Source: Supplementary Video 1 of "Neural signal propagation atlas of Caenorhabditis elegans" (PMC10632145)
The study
The authors activate single neurons, one at a time, by two-photon light in the heads of immobilized but awake C. elegans hermaphrodites, while recording calcium across the head neurons, to map how signals travel between neurons.

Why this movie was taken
It is part of the validation of the light-activated GUR-3/PRDX-2 system, here with the neuron M1 as target. Clips from four animals are shown; the strain is not named, but is probably TWISP (AML462, wild-type background). Top panel: z-projection of tagRFP-T, which marks neuronal nuclei and shows their positions. Bottom panel: z-projection of GCaMP6s, a calcium sensor in neuronal nuclei, brighter when calcium rises (false colour, blue low to red high). Cross-hairs (green above, red below) mark the neuron being targeted, and its name appears beside the clock; each stimulus lasts 0.5 s. The printed clock is in seconds, with about 2 volumes per second, and jumps between animals. No scale bar.

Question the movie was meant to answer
What, if anything, changes in the head, in brightness or in position, when M1 is stimulated?

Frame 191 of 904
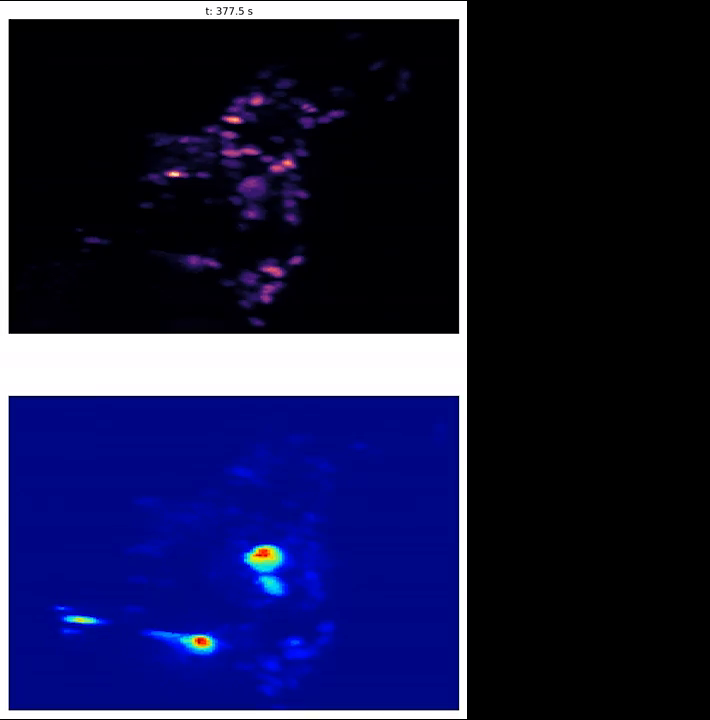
The system is the *C. elegans* head: neurons packed in ganglia around the nerve ring, plus the small, largely separate nervous system of the pharynx, the muscular feeding tube. M1 belongs to the pharynx: its cell body lies in the terminal bulb and its axon runs forward to the anterior tip (PMC3815062). In other work, this cholinergic motor neuron excites anterior pharyngeal muscle and drives spitting. Its own response to light depends almost entirely on LITE-1, with native GUR-3 adding only a small early part (PMC8331187). Here, added GUR-3/PRDX-2 should let a 0.5 s two-photon pulse depolarize a chosen neuron. Calcium would then enter and reach the nucleus, where GCaMP6s reports it with a smoothed, delayed signal. Stimulating M1 could therefore raise calcium in M1, recruit connected neurons, or contract pharyngeal muscle and shift nearby nuclei even though the worm is immobilized.

No target is named or marked, so the animal is between stimuli, though at 377.5 s earlier ones may have occurred. tagRFP-T shows many nuclei in separate clusters, giving a reference for later movement. GCaMP6s is strong in only a few places: a large round cell and its smaller neighbour, a cell with a tapering process, and an elongated spot beyond that process. Most other nuclei are dim. Uneven sensor expression could produce this pattern as easily as calcium differences, so one frame cannot show which neurons are active; changes over time will.

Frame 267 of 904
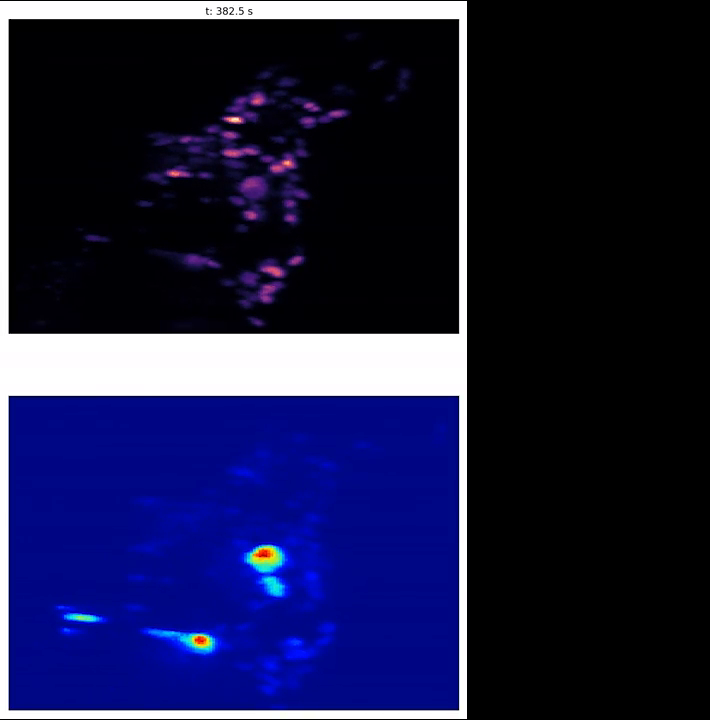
The head neurons stay at a steady baseline from 377.5 to 382.5 s. With no neuron targeted, no nucleus shows a lasting GCaMP6s rise or fall, and the nuclei keep their arrangement in tagRFP-T, so there is no sign of a muscle contraction pulling on the tissue.

The large round cell, its smaller neighbour and the cell with the tapering process all stay bright for the full 5 s. A brief calcium transient would probably have begun to fade visibly in that time, so their brightness more likely reflects heavy sensor expression or sustained calcium, which these frames cannot separate. The elongated spot beyond the process varies only slightly, without a trend.

Some tagRFP-T nuclei also brighten and dim from volume to volume. Because tagRFP-T does not sense calcium, this probably comes from tiny movements or uneven depth sampling, and similarly small GCaMP6s flickers should not be read as neural activity. A response to M1 would have to stand clear of this baseline.

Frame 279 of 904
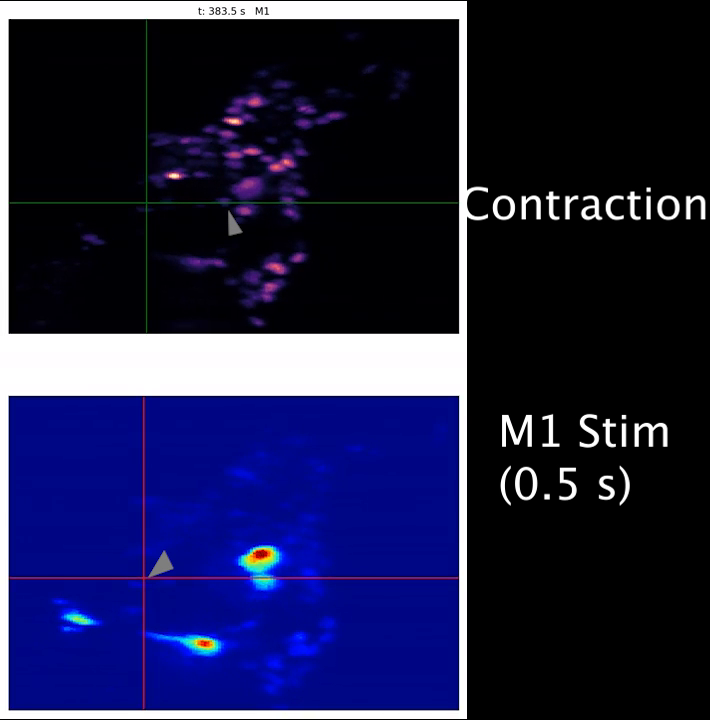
The head tissue is now shifting as M1 is stimulated, which fits a muscle contraction. In the first targeted volume (383.0 s), the large round cell's smaller neighbour has moved closer to it and the elongated spot has tilted. By 383.5 s, when the authors mark a contraction, the cell with the tapering process has shifted slightly in the opposite direction. tagRFP-T nuclei also move by unequal amounts, so the tissue is deforming rather than drifting as a block, beyond the earlier baseline.

M1 probably depolarizes through GUR-3/PRDX-2 and releases transmitter onto pharyngeal muscle, although muscle itself is unlabelled. M1's nucleus shows no clear GCaMP6s rise, and no other nucleus brightens convincingly. Synaptic output can precede a nuclear calcium signal, so this does not mean M1 stayed silent. A direct effect of light on tissue, or a coincidental movement, remains possible until the response repeats.

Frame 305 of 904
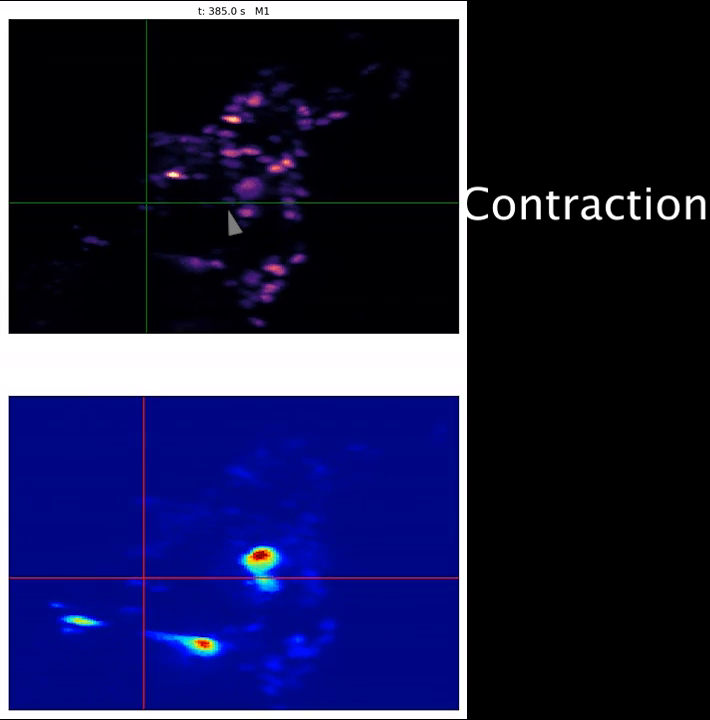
The head tissue keeps moving after the M1 pulse ends, and M1's own calcium now rises. Nuclei stay near their greatest displacement at 384.0 s, move about halfway back at 384.5 s, and are pulled out again at 385.0 s. The smaller neighbour follows the same course: close against the large round cell, apart, then nearer again. This looks like a contraction that partly relaxes and then renews, although two volumes per second cannot resolve separate twitches.

From 384.0 s M1's nucleus is two to three times brighter in GCaMP6s than at baseline, while its tagRFP-T is about as bright as before or dimmer, so depth or position cannot easily explain the rise. It still looks faint because a few much brighter cells set the display scale. Calcium probably entered through GUR-3/PRDX-2-driven depolarization. The rise becomes clear only after movement has begun, but the cross-hair and a drop in M1's tagRFP-T hide the first volumes, so that order is uncertain.

In other work, light drives M1 to hold anterior pharyngeal muscle contracted during spitting (PMC8331187), so a lingering effect is plausible. M1 may stay depolarized, or the muscle may relax slowly. The large cell dims briefly at 384.5 s and recovers, probably because movement changes how it is sampled in depth. Recruitment of other neurons is not evident.

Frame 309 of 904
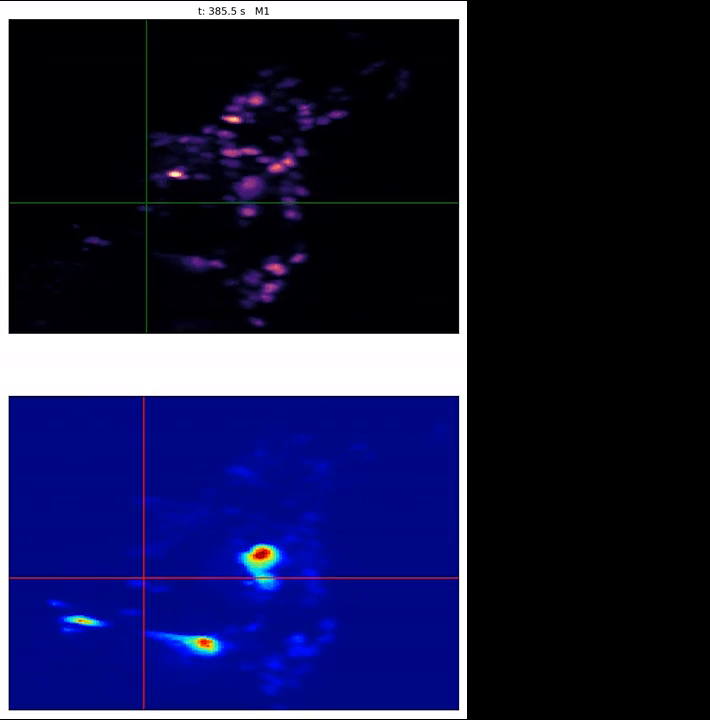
The head is still held out of place at 385.5 s, about 2.5 s after M1 was first targeted, although the authors have removed their contraction mark. tagRFP-T nuclei remain displaced by about three quarters of the peak amount and are still shifting more between volumes than they did at baseline. The smaller neighbour still lies against the large round cell. Pharyngeal muscle is therefore probably still pulling, though less strongly. Stiff surrounding tissue could also be slow to recoil, and with muscle unlabelled these cannot be separated.

M1's nucleus remains bright in GCaMP6s relative to its own baseline, about threefold when judged against its tagRFP-T, so its calcium has outlasted the 0.5 s pulse by some 2 s. That fits slow GUR-3/PRDX-2 signalling or slow calcium clearance from the nucleus. The elongated spot is slightly brighter, but within its usual flicker, and no other neuron shows a convincing response. In this trial M1's calcium rise and the movement of the tissue are the two responses.

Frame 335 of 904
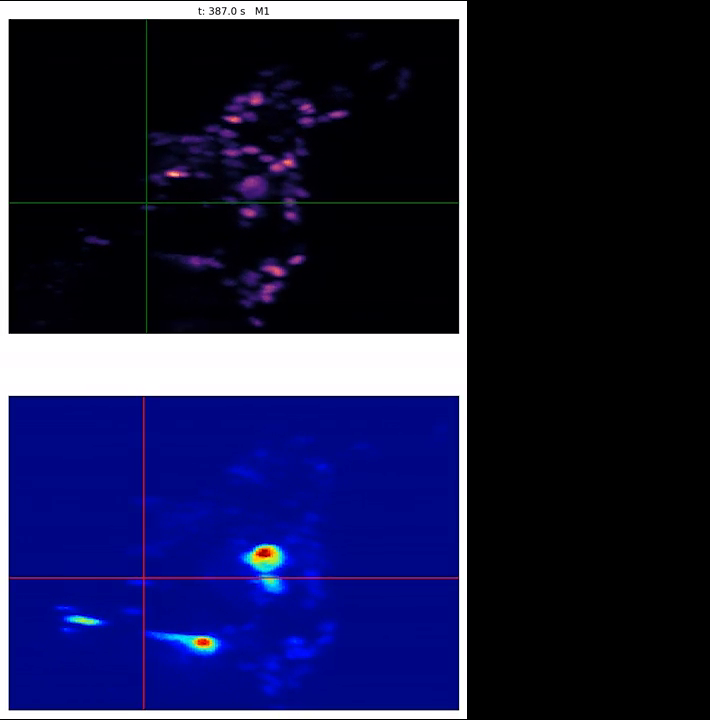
The head tissue makes one more quick shift and then rests, probably as the pharyngeal muscle lets go. Between 385.5 and 386.0 s the smaller neighbour pulls partly away from the large round cell, reversing its approach when M1 was first targeted. Several tagRFP-T nuclei, including the large one, shift back in the same step. Little moves from 386.0 to 387.0 s, but many nuclei rest slightly away from where they began, so recoil is incomplete.

A single step followed by stillness fits muscle relaxation and elastic recoil better than slow drift, though a last weak twitch is possible. If it is relaxation, M1's drive on the muscle had faded within about 3 s of first targeting.

M1's nucleus nevertheless stays at about three times its baseline in GCaMP6s, relative to tagRFP-T, through 387.0 s. Nuclear calcium therefore outlasts the pull on the tissue. Calcium probably leaves the nucleus slowly, so it is a poor guide to when M1 stops releasing transmitter; adaptation of the muscle could also end the pull first. The elongated spot dims and partly recovers, within its usual flicker, and no other neuron responds convincingly.

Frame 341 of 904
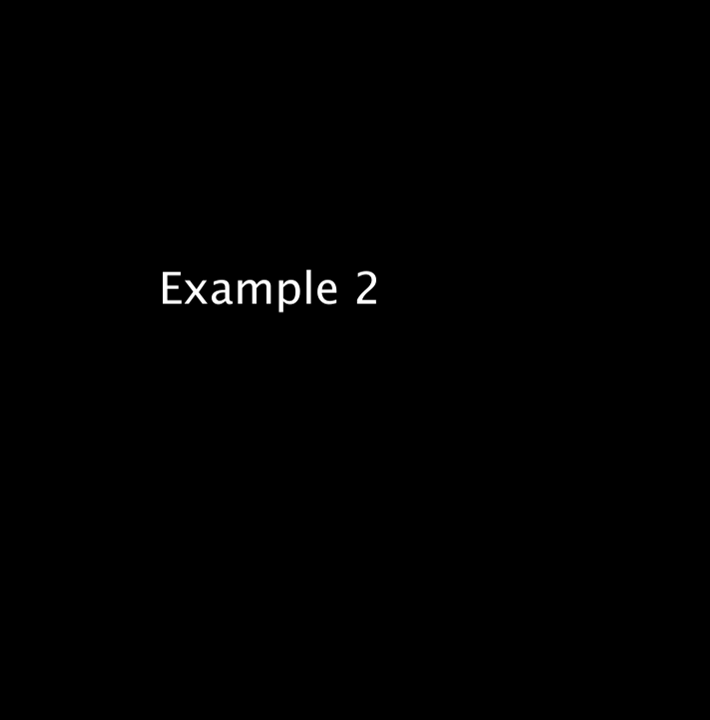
The first animal's record ends about 4 s after M1 was first targeted, and a title card introduces the second, so no tissue is visible and nothing more can be said about how that head recovered. When last seen, its tissue was at rest while M1's calcium was still raised, so how long M1's response lasted is unknown. A slower response in neurons downstream could also have come after the cut.

The second animal can test whether the movement was caused by M1. If M1 drives pharyngeal muscle, the nuclei should again shift unequally soon after the pulse, having been still beforehand; a chance twitch should not keep that timing. Repetition alone would not exclude a direct effect of light on the tissue, which would need a control such as targeting a different neuron. Sensor expression and head orientation may differ between worms, so the useful comparison is each animal's change from its own baseline.

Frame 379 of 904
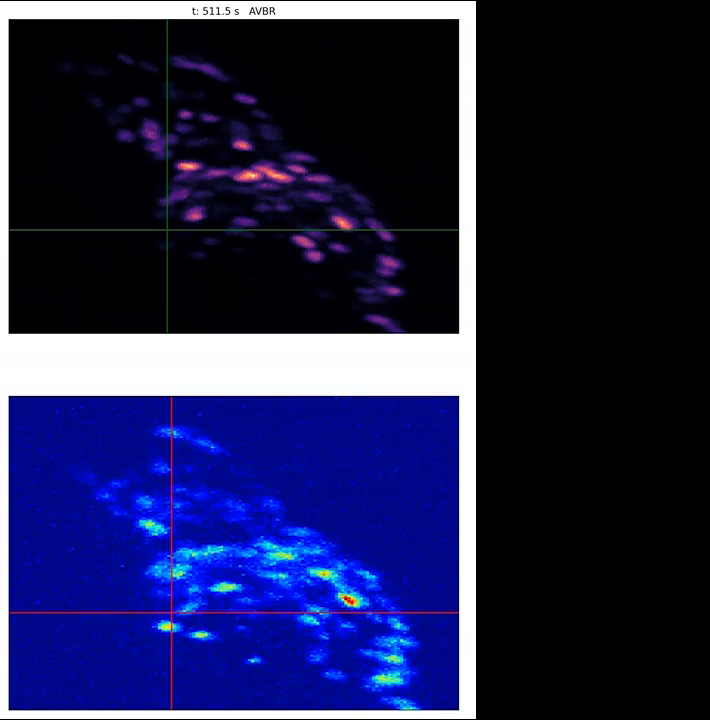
The second animal is marked for AVBR rather than M1, which could supply a within-animal control for a direct effect of light. In the first animal, though, M1's name stayed up well beyond its 0.5 s pulse, so a name does not prove that light is on now; AVBR's pulse may already be over. In other work, AVB neurons are premotor interneurons that promote forward movement, largely through gap junctions with B-type motor neurons; they are not pharyngeal motor neurons. If light alone deforms tissue, AVBR's pulse should move this head as the first one moved. If M1's output matters, its nuclei should move far less, although AVB could still excite some body-wall muscle.

A single volume cannot show whether anything has moved or brightened. tagRFP-T outlines dense clusters of neurons, but no strong GCaMP6s signal lies at the marked position of AVBR, so a calcium rise there is not evident yet. GCaMP6s is visible in more nuclei than in the first animal, strongest in one cell well away from AVBR; expression, display scaling or ongoing activity could each explain this.

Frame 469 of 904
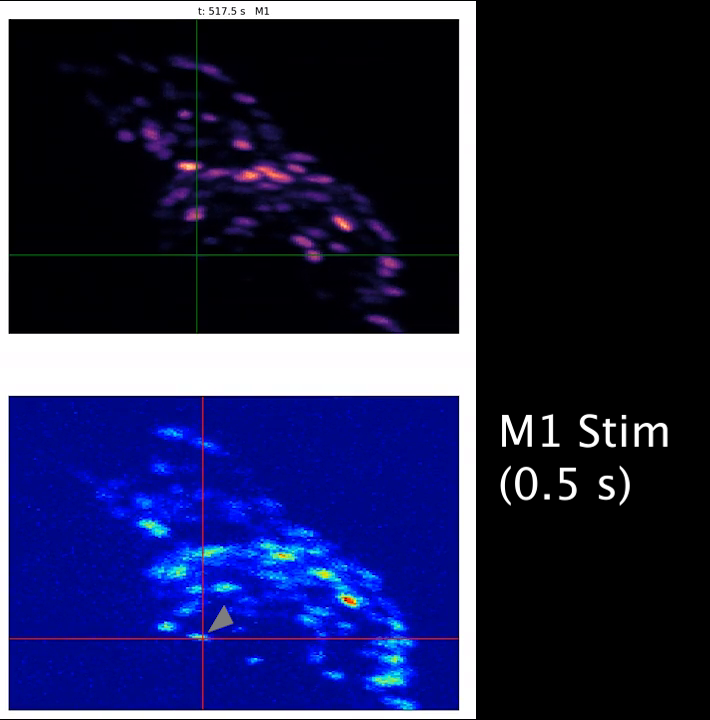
M1 has just been stimulated in the second animal, and the head has not yet responded. At 516.5 s, one volume before M1 is named, a streak of extra GCaMP6s-channel signal appears at and beside M1, while tagRFP-T nuclei hold still. It fades almost completely in the next volume. This is probably the stimulating light itself exciting sensor around its target rather than calcium or a twitch, which would put the pulse at about 516.5 s. It also suggests that the light reaches past M1's nucleus. By 517.5 s tagRFP-T nuclei are as still as before, so muscle shows no pull about 1 s later. The cross-hair covers much of M1's nucleus, which makes it look flattened, and no calcium rise is convincing.

During the AVBR clip the head stayed still from 511.5 to 515.5 s, with no evident rise at AVBR. A bright neuron beside AVBR's mark lost over a third of its GCaMP6s signal by 516.0 s, probably decaying activity left from before the clip.

AVBR's name was up for at least 4 s, far longer than a 0.5 s pulse, so the clip may have begun after its light ended. It gives a quiet baseline but does not rule out movement during AVBR's pulse.

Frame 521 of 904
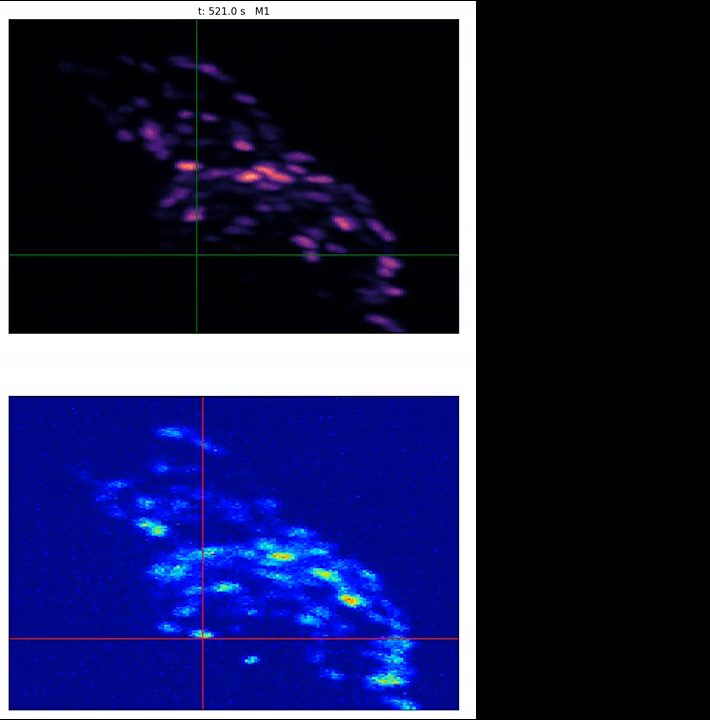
The second animal's head also deforms after M1 is stimulated, which strengthens the case that M1 drives pharyngeal muscle. From 518.5 s, 1.5 s after M1 was first named and about 2 s after the probable pulse, two neighbouring tagRFP-T nuclei well away from M1 shift and draw closer together. The upper one moves first, by about a third of a nuclear width, and a few nuclei around them follow. Most others barely move, so the tissue is squeezed locally, probably by contracting pharyngeal muscle. The pull waxes and wanes until 520.5 s, when the authors' mark ends. At 521.0 s the upper nucleus of the pair is back in place and the lower nearly so, while one nearby nucleus is still displaced, so recoil is mostly complete. The response starts later and is more local than in the first worm, and a direct effect of light remains possible.

M1's GCaMP6s signal looks thinner or fuller from volume to volume as the nucleus shifts against the cross-hair, but it never exceeds its own earlier range. M1 can therefore move tissue without a detectable rise in nuclear calcium here, or the rise is hidden. No other neuron shows a sustained calcium rise, and the neuron beside AVBR's former mark keeps fading.

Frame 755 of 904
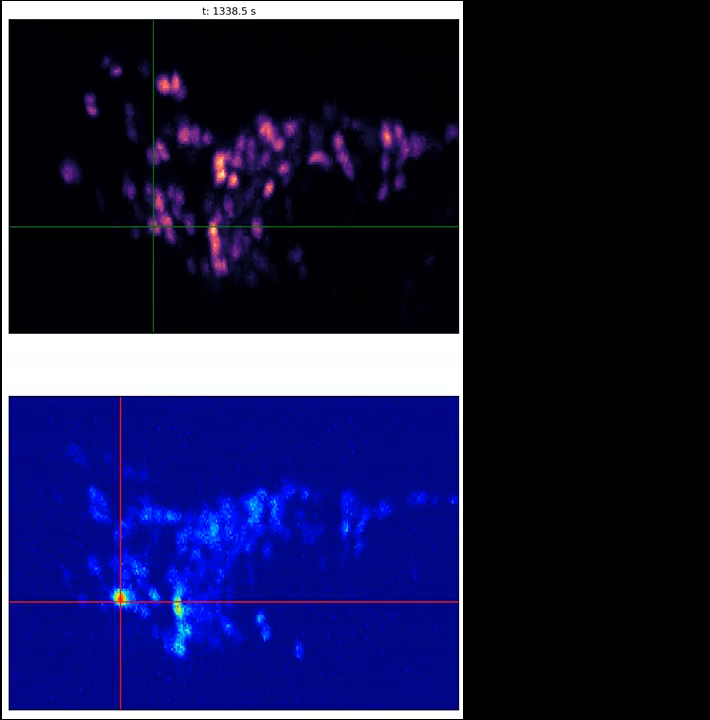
A third worm's head also deforms after M1 is targeted, but later than the first two. While CEPDL is named, from 785.0 to 789.0 s, its tagRFP-T nuclei hold still. M1 is named at 790.5 s, and for about 2 s almost nothing moves. Some nuclei begin to shift at 793.0 s, and by 793.5 s about two thirds are displaced, some by over a third of a nuclear width and in different directions. The two groups the authors mark border a region with few nuclei, probably the pharynx, so contracting pharyngeal muscle is the likely source. The tissue is still displaced when the clip ends at 794.5 s. No nucleus stands out in GCaMP6s at M1's mark and nothing there brightens, though one very bright cell sets the display scale and a small rise would be lost.

A fourth worm's head is now in view, with its ganglia laid out differently, so the large rearrangement of nuclei is a difference between worms and not a contraction. The marked neuron carries the strongest GCaMP6s signal in this head, while its tagRFP-T is only moderate, which hints at raised calcium, though sensor and marker levels can differ between cells. No name appears beside the clock, so the marked cell need not be M1, and its pulse may be past.

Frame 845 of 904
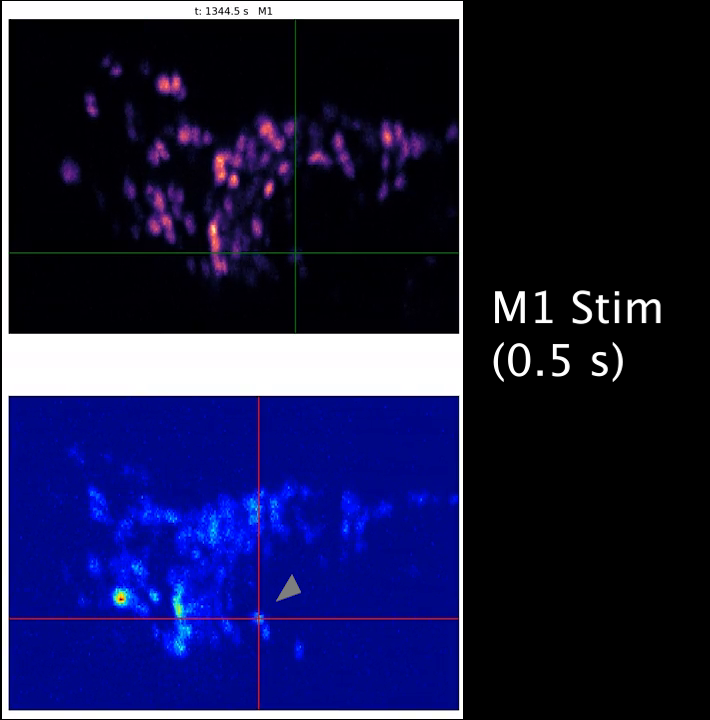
M1 is now targeted in this animal, and the head gives no convincing response yet. tagRFP-T nuclei keep their arrangement from 1338.5 to 1344.5 s, so pharyngeal muscle shows no sign of contracting beforehand. That quiet baseline will make any movement after the pulse easier to attribute to M1. At 1343.5 s, one volume before M1 is first named, a faint halo surrounds its nucleus in GCaMP6s and is gone in the next volume, as in the second worm. It is probably the stimulating light exciting sensor around its target, so the pulse falls at about that time. Muscle may simply not have had time to pull: clear deformation came 1.5 s after M1 was named in the second worm and later still in the third.

M1 is a different cell from the strongly bright neuron marked earlier. It is dim in both channels, and the cross-hair partly hides any small calcium rise. The earlier target stays bright for 6 s, without a clear transient, which fits sustained calcium or uneven expression. The head's stillness while that unnamed cell was marked weakly suggests that targeting a neuron does not by itself move tissue, but its pulse may have preceded this clip.

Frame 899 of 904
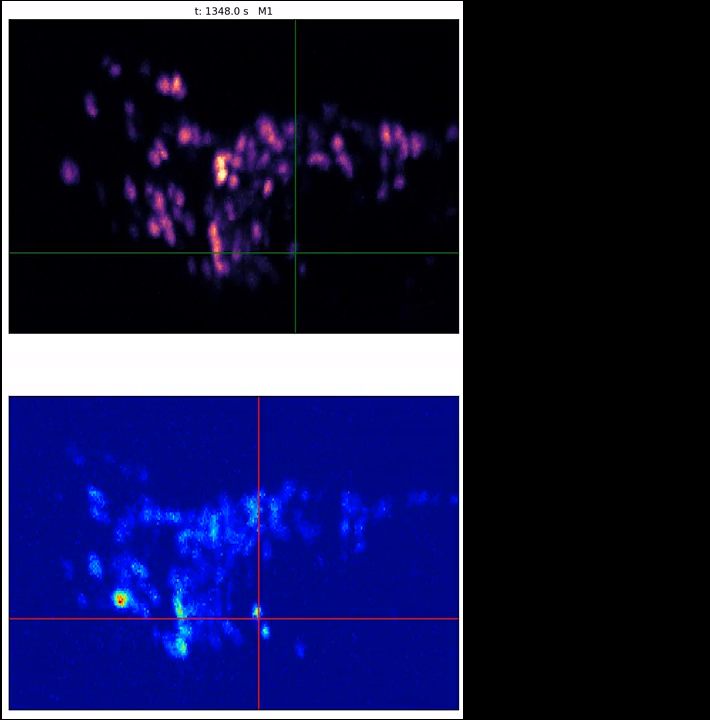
M1 raises its calcium and the head contracts almost together in this trial. Nuclei are still quiet at 1346.0 s, when the authors' mark appears; at 1346.5 s, 2.5 s after M1 was first named, the marked tagRFP-T nuclei jump by about a third to a half of a nuclear width. They stay displaced through 1347.5 s and are mostly back by 1348.0 s, consistent with pharyngeal muscle pulling and relaxing. M1 and some nuclei nearer to it remain displaced at that point.

M1's nucleus slides out from under the cross-hair from 1346.5 s, and its GCaMP6s climbs to about twice baseline by 1347.0–1348.0 s. Its tagRFP-T rises by much less, so movement or a depth shift explains only a small part. Relative to tagRFP-T, the rise is already evident at 1346.5 s, in the same volume as the first clear movement. Calcium probably entered through GUR-3/PRDX-2-driven depolarization; whether it leads or follows the muscle cannot be resolved at this rate. As in the first worm, M1's signal stays high while the tissue recoils.

A small neighbour flickers and ends brighter, but its tagRFP-T also rises and it flickered before, so recruitment by M1 is not convincing. Other neurons stay near baseline. Contraction in every worm supports M1 driving muscle, though a direct light effect is not excluded.

